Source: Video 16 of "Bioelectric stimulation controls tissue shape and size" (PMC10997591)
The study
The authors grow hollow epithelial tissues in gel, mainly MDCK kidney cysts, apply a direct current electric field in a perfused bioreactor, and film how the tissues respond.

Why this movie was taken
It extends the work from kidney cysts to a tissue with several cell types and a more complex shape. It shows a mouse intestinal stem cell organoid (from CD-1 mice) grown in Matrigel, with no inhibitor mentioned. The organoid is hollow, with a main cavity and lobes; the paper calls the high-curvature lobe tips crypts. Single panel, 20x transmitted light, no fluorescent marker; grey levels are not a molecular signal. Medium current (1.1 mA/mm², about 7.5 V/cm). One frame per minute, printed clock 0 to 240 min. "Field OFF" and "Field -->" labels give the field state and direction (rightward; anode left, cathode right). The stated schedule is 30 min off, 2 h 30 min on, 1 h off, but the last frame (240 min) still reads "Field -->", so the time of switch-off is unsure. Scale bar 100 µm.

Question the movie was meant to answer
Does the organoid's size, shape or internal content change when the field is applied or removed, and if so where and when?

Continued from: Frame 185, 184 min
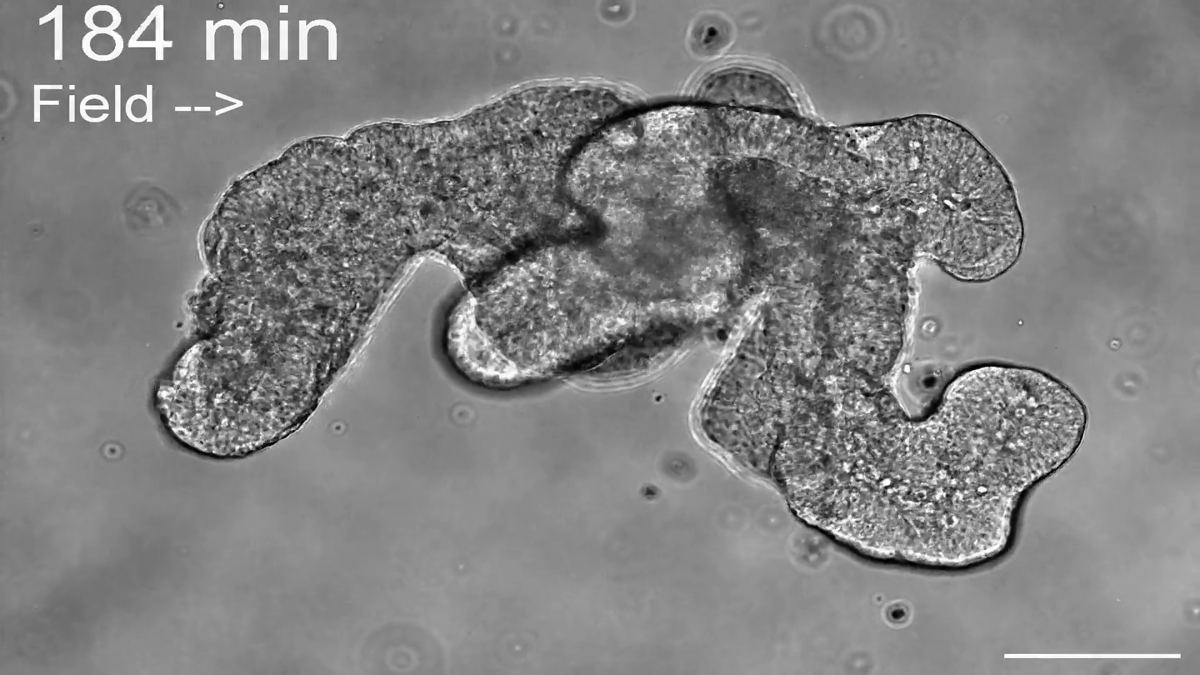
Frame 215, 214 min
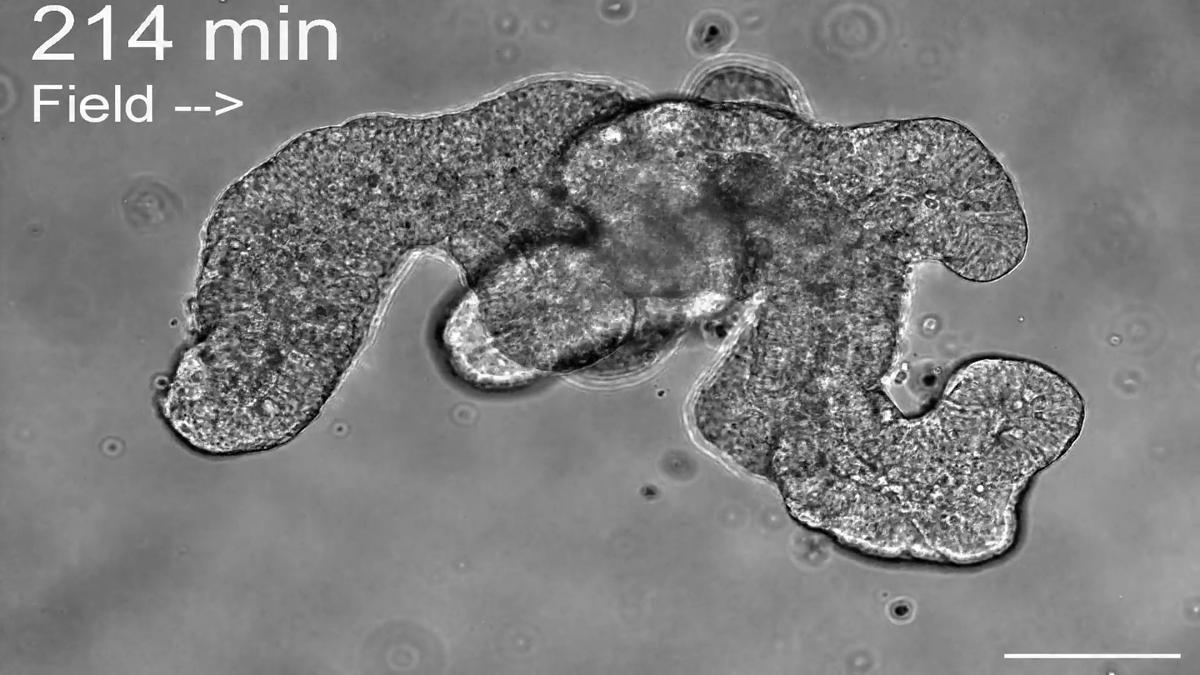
The anode-side crypt stays closed for these 30 minutes and its wall is taking up slack. No lumen reopens, yet the scalloped outer basal outline gradually smooths, most clearly after about 199 min, and the lobe keeps nearly the same width, its outer surface easing outward by only about 3 µm. The columnar cells have probably finished regaining height and repacked, with actomyosin tension and recoiling Matrigel evening out the folds. Slight refilling could also smooth the wall, but no cavity shows. The field was probably off throughout, since switch-off was scheduled for 180 min and the gel jumped then, although the label still reads on. Because the crypt was already closed, its quiet state cannot show whether removal or exhausted secretion keeps it empty.

The side bud gains a sharp curved border on its body-facing side from about 199 min, and looks like a compact rounded lobe with a scalloped rim of cells. It may be rounding up as tension changes, or coming into focus above its neighbours.

The cathode-side crypts remain densely cellular; their tips shift roughly 2 to 5 µm, without swelling or a new wide lumen. A round body about 7 µm across appears in the gel notch between them at 203 min and then shifts along it. It could be an expelled cell or drifting debris, as no cell is seen leaving the wall.

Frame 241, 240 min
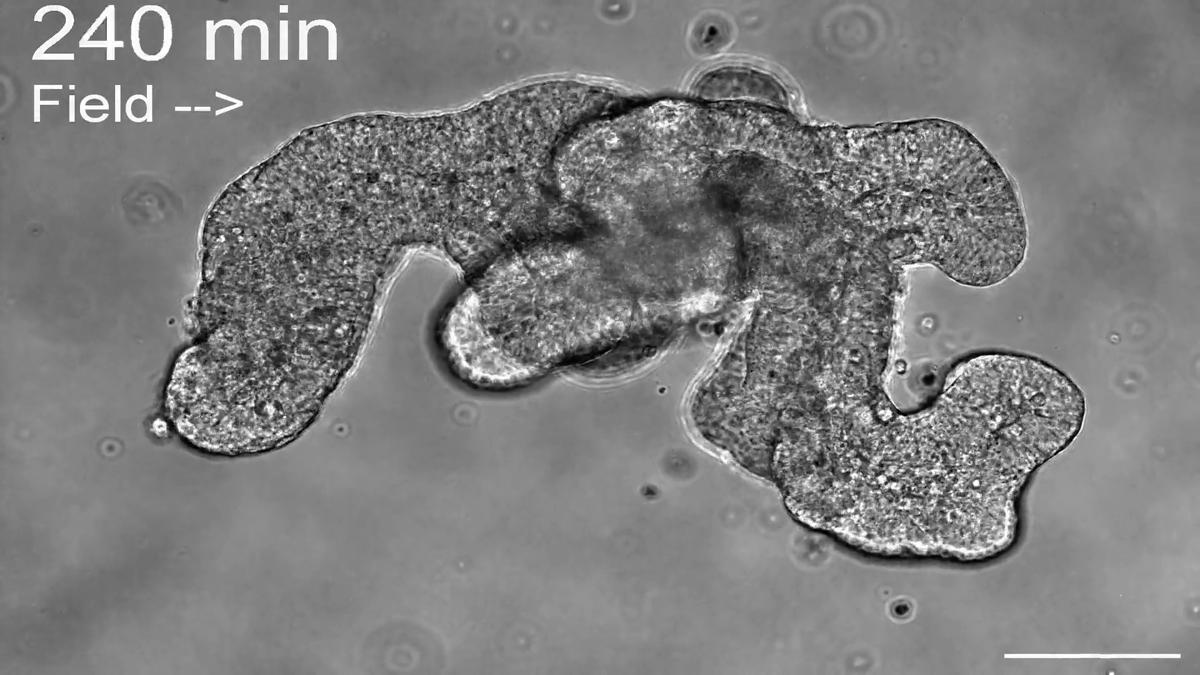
The anode-side crypt ends the movie closed and quiet: no lumen reopens over these 26 minutes, and its width hardly changes. Its columnar cells are probably packed apex to apex again, with little net fluid entry. Between 225 and 227 min a small pale body emerges at the basal outline of its tip and then persists just outside as a refractile body. It may be a cell extruded basally, a bleb, or gel debris entering focus; no breach is visible beside it.

The side bud's curved border fades, returns and is indistinct again by 240 min, so the rounding I suggested earlier was probably a focus effect. The cathode-side trunk shows a sharper inner border and wall striations, but no widening cavity; its crypts remain dense.

In this one organoid, inflation began soon after field onset and was asymmetric and transient. Its reversal began just after 130 min, well before the scheduled switch-off, so field removal probably did not trigger it. The field was probably off in this last hour despite the label, but it went off after the crypt had closed, so the inflated crypt's response to removal remains untested.

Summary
This organoid is a closed epithelium whose cells probably move ions, with water following, into a sealed lumen; cavity size depends on inflow, leak and wall tension. Over 30 min without a field, it showed no clear fluid gain or loss. Within a minute or two of field onset, the anode-side lobe's nearly closed lumen began opening. Its cavity was roughly 45 to 50 µm wide by 42 min and opened toward the body abruptly at 50 to 51 min. Its columnar wall then thinned, and the basal surface bulged outward, peaking near 130 min, when the lobe's projected area was about 50% above its value just before the field. Packed contents, probably shed cells, dispersed into the fluid. The lobe reversed just after 130 min with the label still on, slowed near 163 min, then emptied and closed by 179 min as its wall thickened. It stayed closed to 240 min. The cathode-side crypts opened no wide cavity and their summed projected area stayed within about 3%, though both changed shape.

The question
Mostly answered for application, not for removal. Size, shape and luminal content change after field application, mainly in the anode-side lobe: compare 0 min (solid), 31 to 42 min (lumen opening), 124 to 130 min (near maximum) and 163 to 184 min (emptying and closure). The quiet baseline and prompt onset support a field effect, and the companion organoid (Supplementary Movie 17) also opens its anode-side lumen just after onset; without an unstimulated control this still cannot prove it. The label never changes, but switch-off probably came at the scheduled 180 min: gel and tissue jump between 180 and 181 min, and the companion's open lumen collapses at 180 to 182 min under the same unchanged label. Here the lobe had already closed, so this movie cannot show what removal does to an inflated lumen; the companion suggests it can collapse. By 240 min the lobe is solid again, with a projected area about 10% above its pre-field value. Focus changes and overlapping lobes limit volume estimates and lumen tracing.

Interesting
First, deflation begins about 50 min before the probable switch-off, abruptly at 130 to 131 min, just after the fastest inflation. Strained junctions may leak, a small tear may open, or secretion may tire. I am confident of the reversal but unsure of its cause; the abrupt start favours a leak over fading secretion. Luminal dextran, current logging and CFTR inhibition would separate these.

Second, the wall thins unevenly: at 124 min the sheet beside the inner crease is thin while the tip stays thicker. Differentiated regions may stretch more than the crypt; in other intestinal organoids, budded crypts hold their shape when the lumen is inflated (PMC11999871). I am fairly sure of the pattern, less of its cause. Lysozyme or Lgr5 markers, myosin imaging and laser cuts would test it.

Third, the upper cathode-side crypt widens by roughly 8 to 14 µm between field onset and 130 min and stays broad, while a basal indentation forms in the lower one from about 52 to 76 min. This could be hidden fluid gain, tension remodelling or early crypt division. I am moderately sure of the shape changes; field dependence is unknown. Volumetric membrane imaging with unstimulated and reversed-field controls would test it.

